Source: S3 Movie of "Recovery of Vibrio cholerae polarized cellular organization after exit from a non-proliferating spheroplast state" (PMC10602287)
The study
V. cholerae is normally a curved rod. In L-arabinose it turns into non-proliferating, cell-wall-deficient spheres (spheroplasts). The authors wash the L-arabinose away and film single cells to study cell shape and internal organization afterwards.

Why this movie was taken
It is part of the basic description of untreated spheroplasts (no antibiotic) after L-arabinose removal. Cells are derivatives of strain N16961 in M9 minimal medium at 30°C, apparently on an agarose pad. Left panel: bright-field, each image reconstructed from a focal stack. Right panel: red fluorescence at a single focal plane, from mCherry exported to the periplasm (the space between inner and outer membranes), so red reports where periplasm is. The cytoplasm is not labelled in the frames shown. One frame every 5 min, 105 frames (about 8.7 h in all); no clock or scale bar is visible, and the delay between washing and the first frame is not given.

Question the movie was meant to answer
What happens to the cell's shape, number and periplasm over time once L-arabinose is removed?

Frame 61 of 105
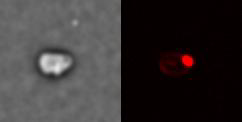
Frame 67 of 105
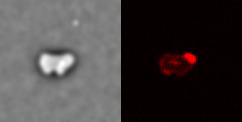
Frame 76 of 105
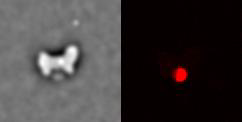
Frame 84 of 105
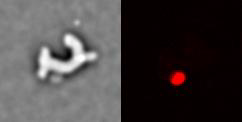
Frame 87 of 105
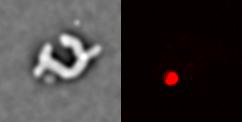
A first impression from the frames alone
Swollen periplasm relocates abruptly: the old pocket and rim empty as a single bleb appears across the cell. Frames show that through frame 72 mCherry is in a shrunken pocket plus a clear rim, with no bright focus in the notch. By frame 75 almost all visible signal is in one compact bleb between two lobes on the opposite side, matched by a dim round body in bright-field. The notes put the onset near 6 h, with pocket and new focus briefly coexisting and the rim dimming after the pocket. That argues against one object sliding under the cell. Inference: continuous periplasm lets the contents flow to the weakest outer-membrane site once cytoplasm fills the old pocket, in a switch-like way (runaway bulging at a concave site where the outer membrane is not held to the wall). Slow shrinkage followed by rapid transfer suggests an instability rather than gradual reabsorption.

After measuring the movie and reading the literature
Trapped periplasm spreads out, then bursts out elsewhere
In all three filmed cholera cells whose surplus fluid between the two membranes was labelled and successfully removed, the fluid did not leave where it was pinched in: it spread around the cell, then within about 5-15 minutes gathered in a blister at a different place.

What could not be tested comes first: there is no photoconversion, no fluorescence stack, no unclipped display, no interval shorter than 5 min, and no cell carrying both FtsK and periplasm labels. Flow and cause are therefore inferred or open.

Vibrio cholerae spheroplasts carry a crescent of surplus periplasm. The source paper says it is engulfed and then expelled as a vesicle. In 3 of 3 labelled cells that completed this, the movies show a spreading step and a remote exit in between.

In S3 the first reader's observation is right, and a frame it did not list strengthens it. At frame 72 mCherry sits in a shrunken corner pocket and a bright rim. At frame 73 a small focus has appeared in the notch across the cell while pocket and rim are still lit. By frame 76 the pocket has fallen from 249 to 13 and the rim from 55 to 9, and the bleb has grown from 56 to 128 px. Over the preceding 85 min the rim had risen almost fourfold as the pocket faded.

In S1 the pocket opens along the edge, and at frame 54 a focus appears on the flank while the tip is still lit; the tip is nearly dark at 55. In S2 an internal pocket spreads, and from frame 63 a bleb forms on the other side, holding 66% of displayed red by 66. Total red is nearly level at onset in all three, favouring transfer, but falls a frame later in S3 and S1, as clipping predicts; loss is not excluded.

Some results limit the claim. S13 shows no visible vesicle in the frames viewed, though it lacks periplasm label. In S5, where engulfment fails, the rest of the cell also dims as the pocket widens, without a remote bleb. S3 alone could be rescaled; S1 and S2 are not rescaled to their maximum.

The first reader's instability is not shown: any fast drainage fits. Two of four exits lie in notches by eye; two do not. In S21 FtsK-YGFP lies near the exit site early, fades, and is steady for 35-40 min before the vesicle: one cell, a lead.

The source, the only paper opened, reports vesicles and FtsK at later extrusion sites; Fig 1A and Fig 3C show remote exits. Its text, as read, does not describe spreading, rim emptying or timing. Reference 49 and Figs 4-5 remain unopened. Decisive tests: fast unclipped 3D imaging, pocket photoconversion, and FtsK with periplasmic mCherry.

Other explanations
1. One vesicle slides round or under the cell: about 5%. Against: pocket and small growing bleb coexist in 3 of 3 cells. For: one fluorescence plane.
2. A pre-existing vesicle comes into focus: about 6%. Against: blebs grow from small at the contour while pocket and rest dim, 3 of 3; in S3 the focal-stack bright-field shows no body before frame 74. For: no fluorescence stack; red precedes the bright-field body by a frame.
3. Display rescaling mimics rim changes: about 5%. Open for S3 alone; argued against by S1, S2 and the pocket/rim ratio.
4. Bleb filled by new export, with old marker lost: about 4%. Against: level total at onset. For: later falls in total, which clipping can also explain.
5. Mechanism rival, separate from the route: runaway bulging at a concave, untethered site (first reader): about 25%. For: by eye, S3 and S2 exits are in notches (2 of 4 exits). Against: S1 flank and S21 outer bend (2 of 4). Tethers were not tested.
6. Mechanism rival: aborted division site; untested. The paper reports completed engulfment in ftsZ84 at 42 C, which does not show where vesicles leave.

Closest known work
PMC10602287 (source; the only paper opened): same vesicle expulsion, and FtsK at later, separate extrusion sites. Left as new: the intermediate spreading, the simultaneous dimming of pocket and rest of the cell while the remote bleb fills, and its timing.
Not opened, abstracts from search only: PMC4401780 (V. cholerae spheres after wall-targeting antibiotics), PMC5487896 (Thermosipho outer membranes abruptly inflate), PMC7066135 (Pal at constriction), PMC7969528 (outer-membrane vesicle review). No abstract seen describes the rerouting.
The paper's reference 49 (V. cholerae spheres recovering after antibiotics) is the most likely prior report and was not identified or opened.

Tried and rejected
Tested: splicing, rescaling, sliding, new export. Measurements against or limiting the reading: total red falls after onset in S3 and S1; residual red in S1 and S2; S3 maximum sits at 253-255 throughout; S13 has no visible vesicle; S21 FtsK focus is interrupted at 44-46; 2 of 4 exits are not in notches; in S5 the rest of the cell also dims around frames 92-96 as the pocket crescent widens, without a remote bleb, so rim dimming is not specific to a remote exit (and either connected compartments or rescaling could cause it). S1 values after about frame 59 not used: fixed regions lose the growing vesicle and green overlaps. Concavity judged by eye. Literature searches found no matching description.

